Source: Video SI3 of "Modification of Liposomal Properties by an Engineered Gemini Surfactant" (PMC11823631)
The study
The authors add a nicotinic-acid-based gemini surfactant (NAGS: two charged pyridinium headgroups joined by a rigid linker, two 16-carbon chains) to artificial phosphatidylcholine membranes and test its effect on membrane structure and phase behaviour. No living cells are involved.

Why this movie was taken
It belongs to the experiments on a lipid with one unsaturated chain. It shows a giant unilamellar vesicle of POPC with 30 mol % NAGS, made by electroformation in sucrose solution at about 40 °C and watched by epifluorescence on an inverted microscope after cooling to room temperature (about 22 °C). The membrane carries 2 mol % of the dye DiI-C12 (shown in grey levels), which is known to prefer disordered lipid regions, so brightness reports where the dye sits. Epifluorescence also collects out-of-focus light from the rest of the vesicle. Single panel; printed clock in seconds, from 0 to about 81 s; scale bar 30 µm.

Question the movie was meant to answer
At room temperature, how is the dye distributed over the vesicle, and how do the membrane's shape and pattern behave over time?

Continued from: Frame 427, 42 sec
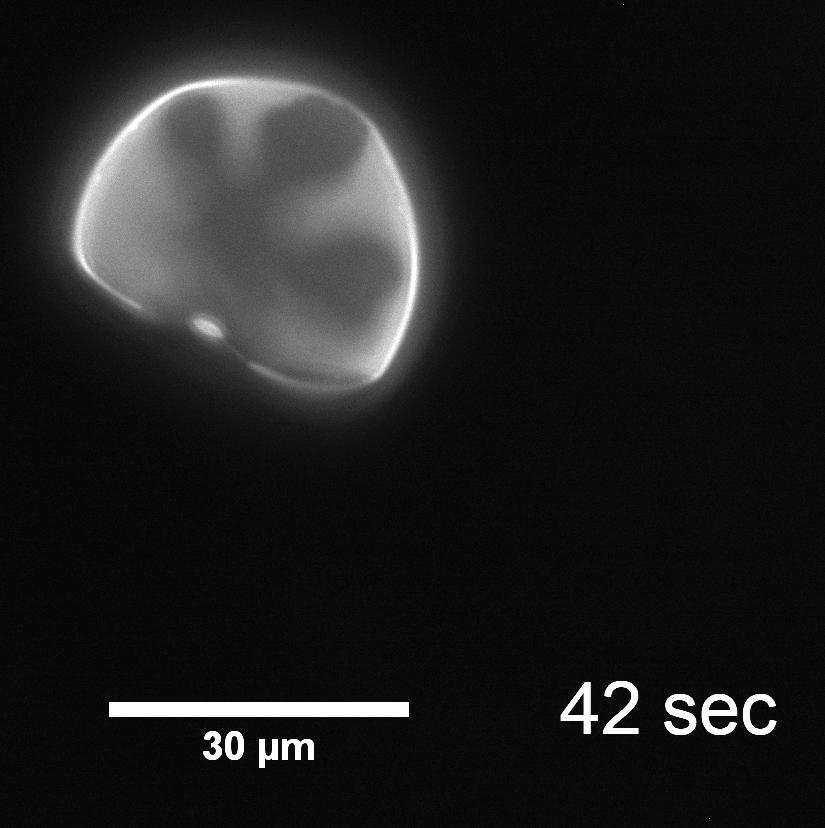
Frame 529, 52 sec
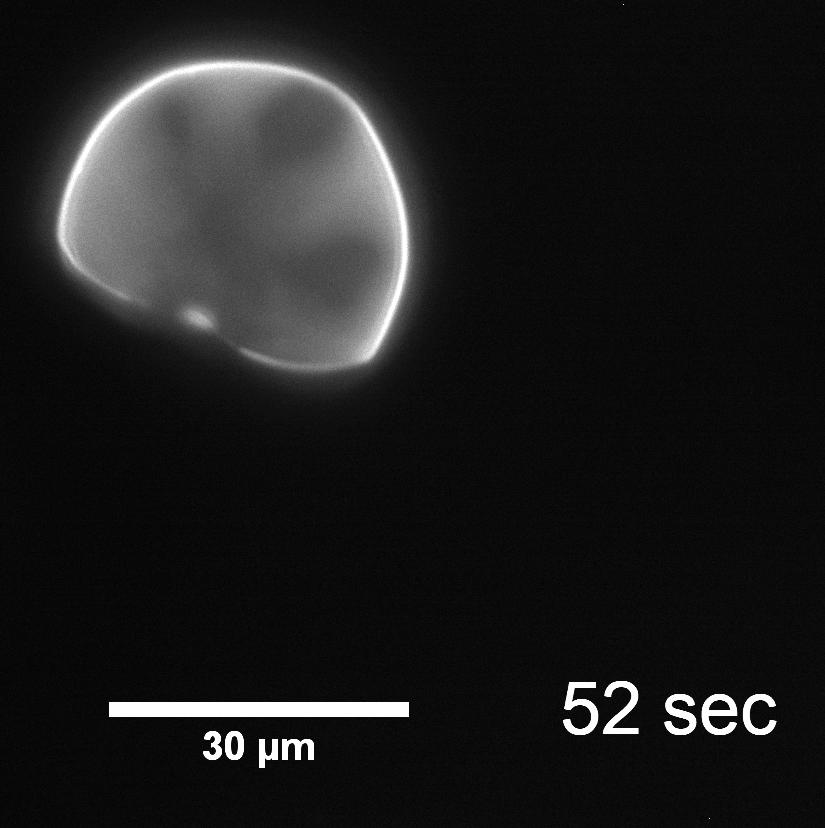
The vesicle keeps its phase-separated pattern while focus sweeps from the pole opposite the cap, up to the cap at 46 s, and back near the equator. The dye-poor area is sharpest at the cap: one continuous centre with rounded lobes up to about 11 µm wide, divided by dye-rich arms. In vesicles of other lipids, similar flower-shaped solid domains grow as single crystals on cooling, with flat cores and petals that bend without stretching (PMC11043355), so this lobed outline is probably frozen from cooling. At 44 s, by contrast, the face looked almost even, so dye-poor lipid may be concentrated on the cap side, although that pole was never clearly in focus.

Shape also differs with depth. One corner rounds off toward the opposite pole, but a straight, dye-rich edge about 11 µm long appears beside it at the cap, supporting a sloping facet. The dent's islet seems nearly to meet the broad dye-rich patch there, but at 14 s a gap of about 3.5 µm separated them. The roll has turned that membrane steeply away, so foreshortening probably narrows the gap.

The vesicle drifts about 4 µm, then moves back about 2 µm after 51 s without deforming, as expected from changing flow or stage movement.

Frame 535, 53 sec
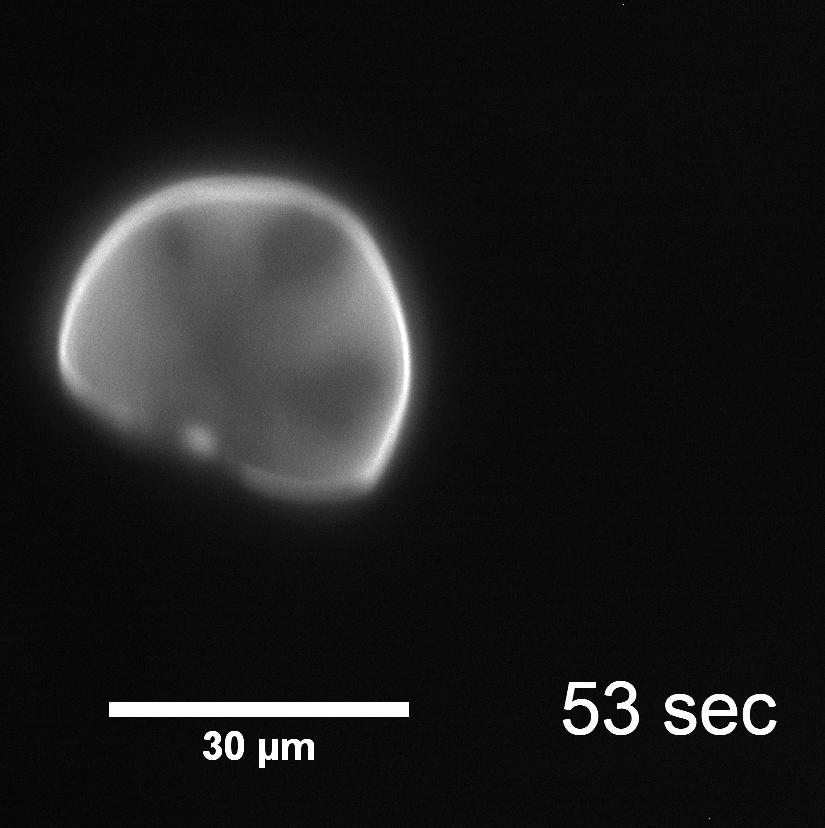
The vesicle keeps its shape and separated domains while being moved as one body about 12 µm in roughly 0.6 s, gathering speed as it goes and far faster than its usual drift of under 1 µm per second. So abrupt a shift, along one straight line and without rotation, is probably the stage being moved to recentre it, and this favours stage movement over changing flow for the small reversal noted after 51 s.

The membrane has not thickened or swelled. The rim broadens only where it lies across the direction of travel, while edges running along that direction stay thin, so this is motion smear during the exposure rather than refocusing. The dent's dye-rich islet is blurred in the same way.

The distance between the two corners changes by less than 1 µm, and the dye-poor patches and wedges hold their places. That says little about stiffness, because chamber, sucrose and vesicle probably moved together with little shear on the bilayer.

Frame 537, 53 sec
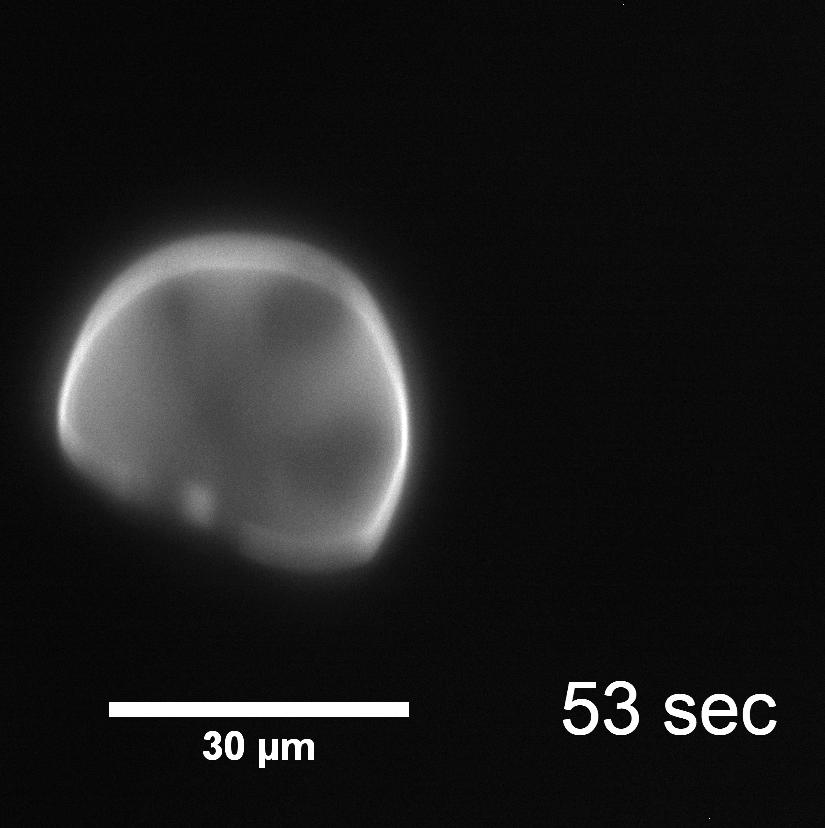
The vesicle keeps its domains and dented outline while being moved about 6 µm farther toward its dented side in roughly 0.2 s, without measurable rotation. The two corners and the dye-rich islet shift by nearly the same distance, as expected if the stage is still moving chamber and vesicle together.

The membrane crossing the direction of travel is smeared over about 3.5 µm, more than before, and the islet is stretched the same way, while edges parallel to travel stay thin. The vesicle was therefore probably moving faster during this exposure; neither the bilayer nor the islet has changed in thickness or shape. Fine detail in the dent cannot be judged until the motion stops.

The dye-poor patches and dye-rich wedges also stay in register with the rim. A fraction of a second is too short for much domain rearrangement, so this adds little evidence about whether the NAGS-rich phase is solid.

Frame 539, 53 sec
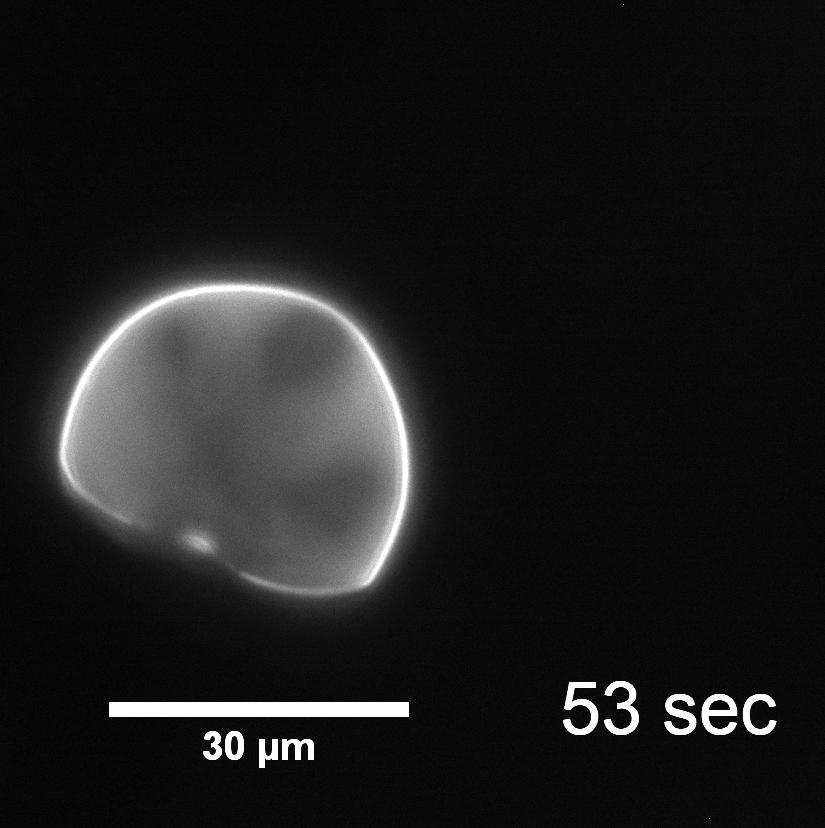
The vesicle has come through the stage move with its domains and dented shape unchanged. It shifts about 4 µm farther, then the smear disappears, so it is at or near rest. The rim is thin all round and the dye-rich islet is again an oval about 3 µm long lying along the dent, confirming that their broadening was motion blur.

The dent is now clearer: dye-poor membrane spans about 11 µm, interrupted by the islet, between two dye-rich edges. Those edges continue past both corners, unlike the arcs at the start of the movie. This is not new dye-rich membrane; the vesicle has rolled since then, so a different section of the same domain map probably lies at the rim. The sharper corner has dye-rich membrane on both sides, where a freely fluid bilayer would normally round off. A neighbouring stiff facet at another depth, or an unresolved NAGS-rich strip, probably holds the kink. The edges on the dented side are dimmer than the long arcs, which fits sloping membrane, though lower dye content is possible.

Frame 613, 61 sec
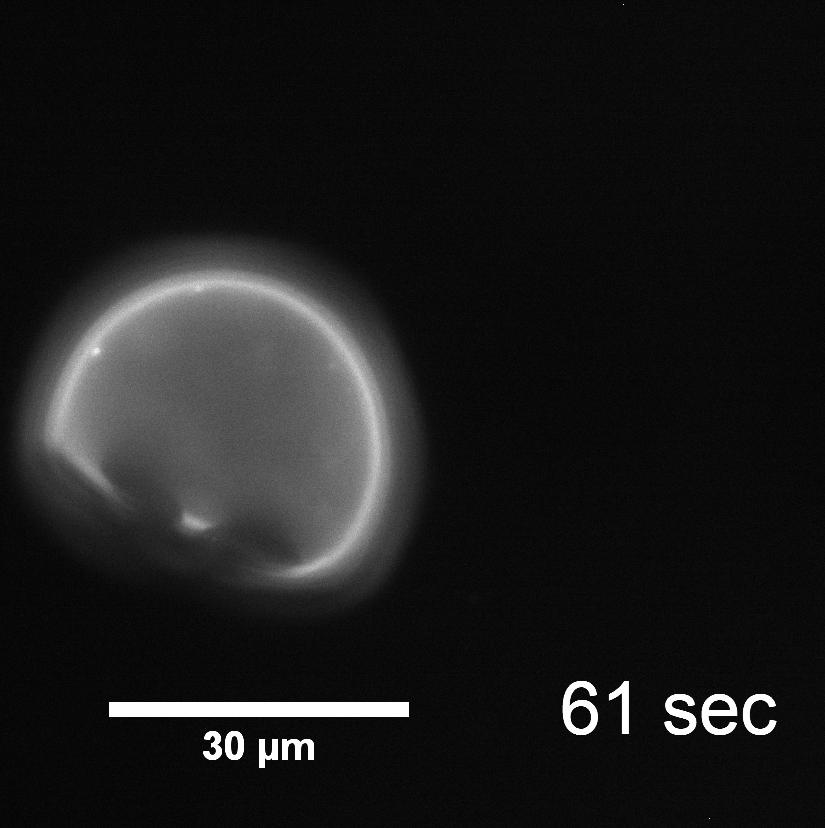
The vesicle probably carries one large stiff domain that covers the cap and runs down the dented side, leaving most of the opposite hemisphere fluid. With focus held on the cap from 56 to 58 s, the dye-poor area shows the same lobes and dye-rich arms as at 14 s, now seen more face-on because the pattern has rolled about 6 µm toward the dented side. The arms have neither merged nor retracted in about 45 s, as expected if a solid-like, NAGS-rich phase froze in place on cooling.

That area reaches the dent through a gap between two dye-rich tips. As focus moves past the equator to the far side, the face becomes almost evenly dyed, but dye-poor notches remain on the dented side around a dye-rich patch, over about 16 µm. Such notches were not evident at a similar focus at 26 s, so the roll has probably turned the dye-poor wall, once partly on the cap side, toward the far pole. Where dye-rich lipid surrounds the face, the contour is nearly circular, as fluid membrane would be; the straight stretch and remaining corner lie beside the dye-poor wall. This strengthens the link between NAGS-rich lipid and bending resistance, although defocus softens the far pole.

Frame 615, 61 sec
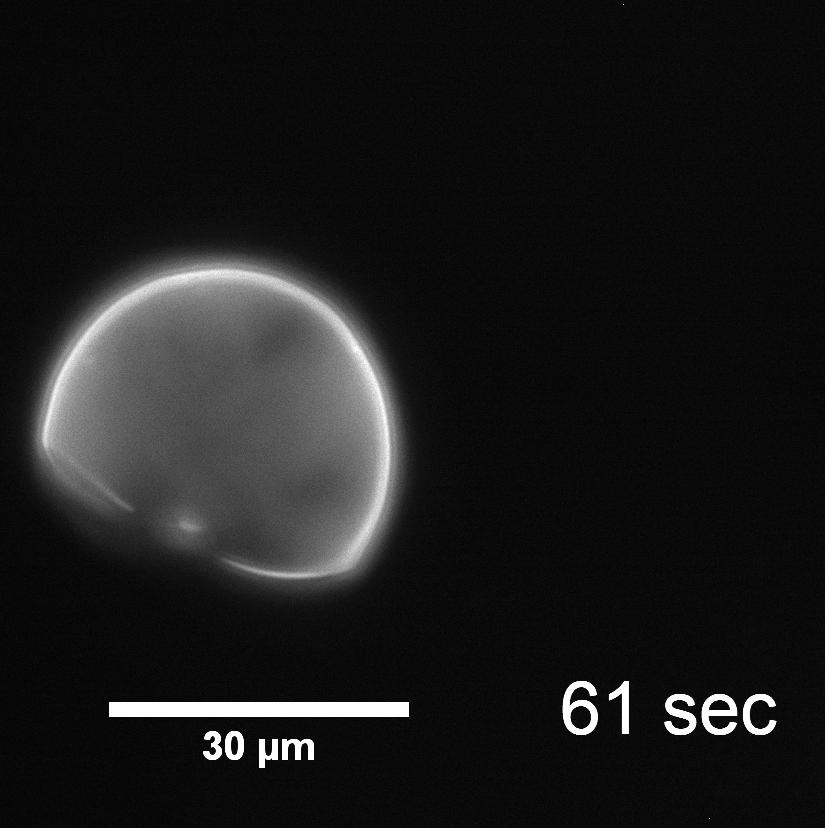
The vesicle keeps its domains and shape as focus returns from the far side toward the equator in under a second. The rim thins, the cross-section widens from about 32 to 35 µm, and faint dye-poor patches return beside the far arc and near the second corner. Lipids could not re-separate that quickly in the same places.

The dye-poor gap in the dent narrows from about 17 to 10 µm, close to its earlier equatorial width, so the probably NAGS-rich wall broadens toward the far side. The bright patch in it dims and gains a halo. Two dye-rich patches about 4 µm apart were visible here together at 16 s, so this is probably the deeper patch fading as diffuse light from the shallower islet spreads over it, rather than one islet changing. A thin straight edge and a diffuse outer arc separate again near the first corner, supporting a sloping facet or fold.

The second corner reappears between dye-rich edges, about 13 µm from the gap. The last note therefore tied corners too simply to the dye-poor wall; a stiff domain at another depth may hold this one. Both specks vanish, placing them probably on the far hemisphere.

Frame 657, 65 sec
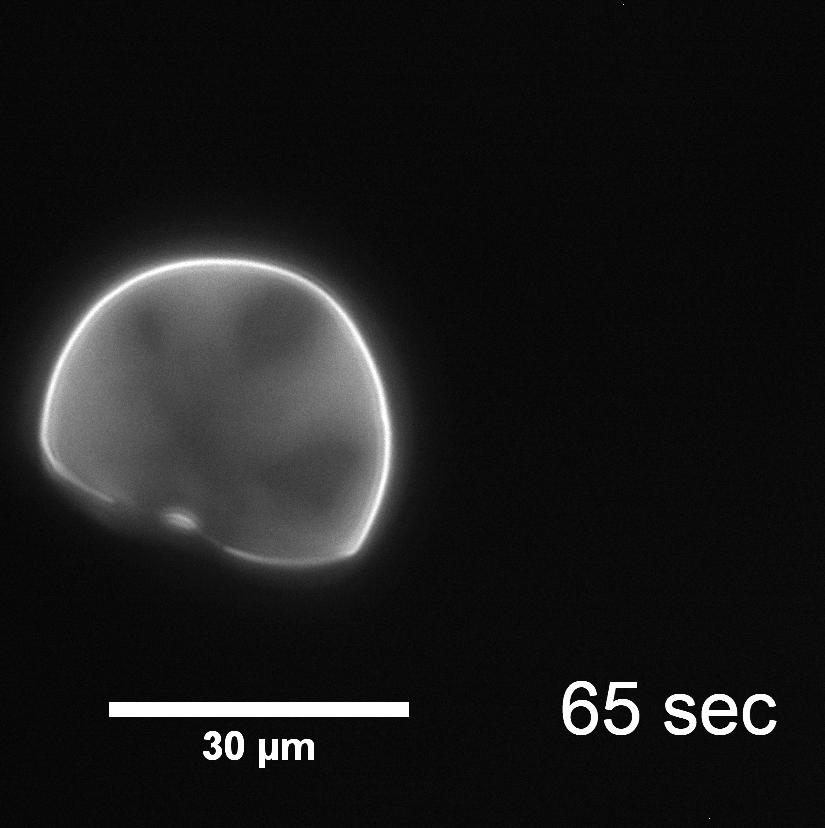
The vesicle keeps its separated domains while focus passes the equator toward the cap by 62 s, then steps back and settles near the equator. The dye-poor patches and wedges darken and fade together within a second, then stay put for 3 s with only about 1 µm of drift, so the lipid pattern itself has not changed.

The second corner sharpens beside a straight edge about 7 µm long, with a dye-poor patch just inside it nearer the cap. This supports a stiff, probably NAGS-rich domain holding that kink from another depth. The first corner shifts about 3 µm along the rim with focus and is blunter near the equator, so it is probably a slanting ridge.

The oval islet becomes sharpest toward the cap, whereas the patch bright at 61 s was sharpest on the far side. Both agree with two dye-rich patches at different depths, as at 16 s, though one continuous strip between them is not excluded. A faint line joins the islet to the neighbouring dye-rich edge, suggesting that the bilayer continues across the gap with little dye.

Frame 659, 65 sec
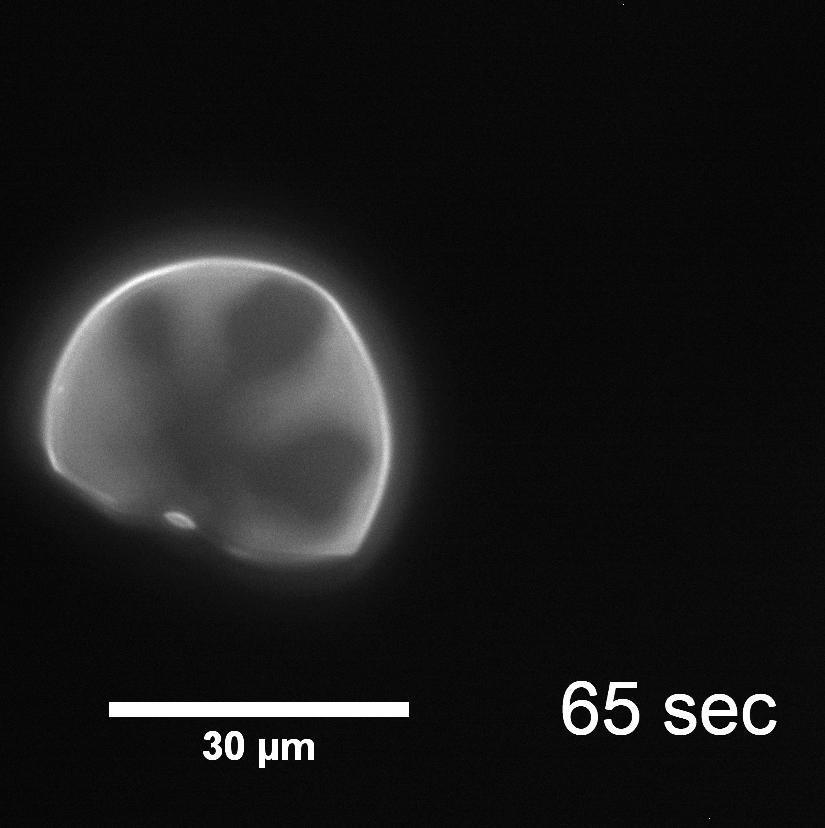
The vesicle keeps its phase-separated pattern; focus steps toward the cap in under a second. The dye-poor lobes darken in place while the rim dims, its halo grows and the cross-section narrows by only about 0.5 µm, too fast and too orderly for new demixing.

At this depth the membrane bends more sharply. The first corner tightens, supporting a slanting ridge, and the rim also kinks beside the large dye-poor bay, then runs nearly straight for about 9 µm toward the next lobe. Dye-rich lipid borders that stretch, so stiff, probably NAGS-rich lobes on either side may be holding fluid membrane flat between them.

The islet resolves into a closed, lens-shaped outline about 3.5 µm long with a dimmer centre. This revives the fold or bud idea: edge-on walls of a small bulge would look brightest, as line tension around a fluid patch could produce, though a defocus fringe remains possible.

A speck appears just inside the arc near the first corner, so not all specks lie on the far hemisphere.

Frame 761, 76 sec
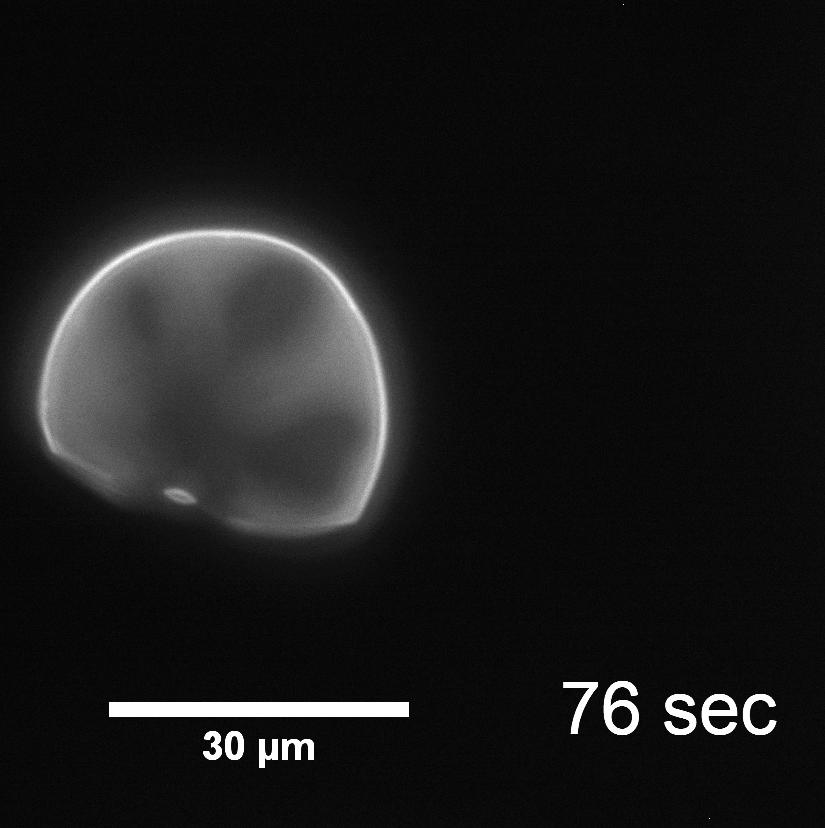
The vesicle keeps its domain map, now unchanged for about a minute since the cap was first seen at 14 s. The dye-rich arms have neither merged nor retracted, as expected if a solid-like, probably NAGS-rich phase surrounds them. The membrane drifts about 2.5 µm in 11 s, slower than most of its earlier drift, and turns in the plane of view by about 2° as one body, with corners, islet and lobes moving together. That is no more than a vesicle this large might turn by thermal motion alone, though weak flow could do the same.

The dye-poor lobes pale gradually and together while the rim sharpens and a faint outer arc separates again from the straight edge near the first corner. This fits a slow return of focus toward the equator, through drift of either the vesicle or the focus. The rim kink beside the large bay rounds off in step, and the corners shift by less than 1 µm relative to the islet, so these are probably contours at another depth rather than relaxing membrane.

The islet's outline, with its dimmer centre, persists throughout and becomes clearer as focus drifts. That modestly favours a small fold or bulge, although defocus fringes are not excluded.

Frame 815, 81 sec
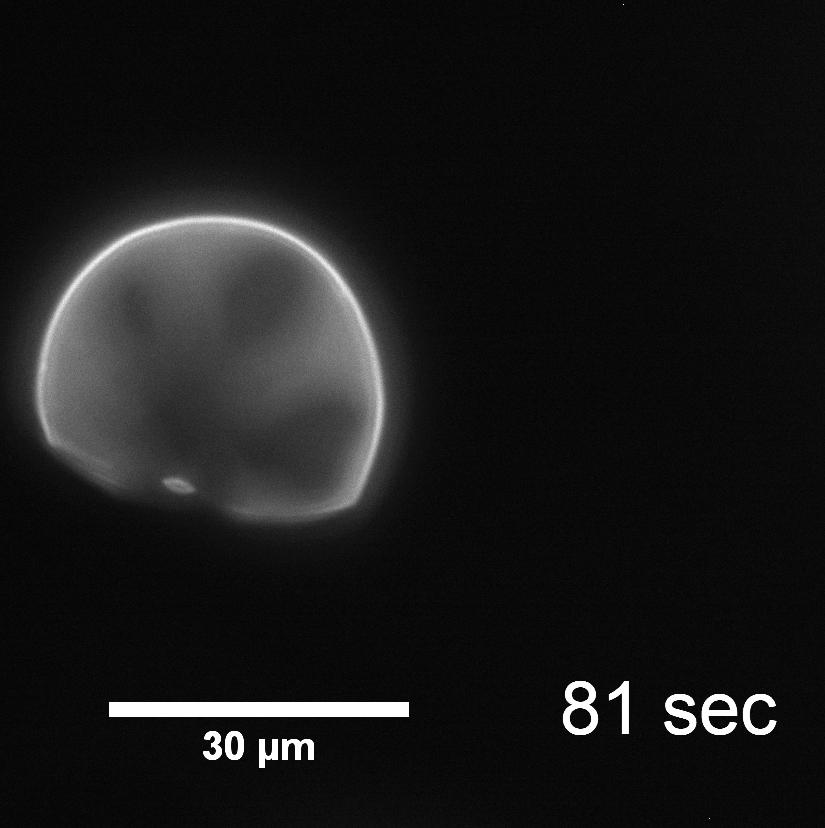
The vesicle turns as one nearly rigid body, by about 2° and mostly after 78 s, while drifting just over 1 µm. The second corner rises about 2 µm, the islet about 1 µm and the first corner less than 1 µm, and the dye-poor lobes shift in step with them. This orderly series fits in-plane rotation better than a refocusing artefact. Moving the stage alone would not rotate the vesicle, so weak flow or Brownian rotation of the vesicle in its sucrose is more likely.

The dye pattern and the kinked contour turn together, and the corners stay within about 0.3 µm of their previous separation, so both probably belong to the membrane itself.

The domain map has now lasted about 67 s since the cap was first seen, without domains merging or rounding. DiI-C12 remains unevenly partitioned, which is best explained by fluid membrane joined to a solid-like, probably NAGS-rich phase that holds the shape. The movie does not directly measure either phase's composition or fluidity.

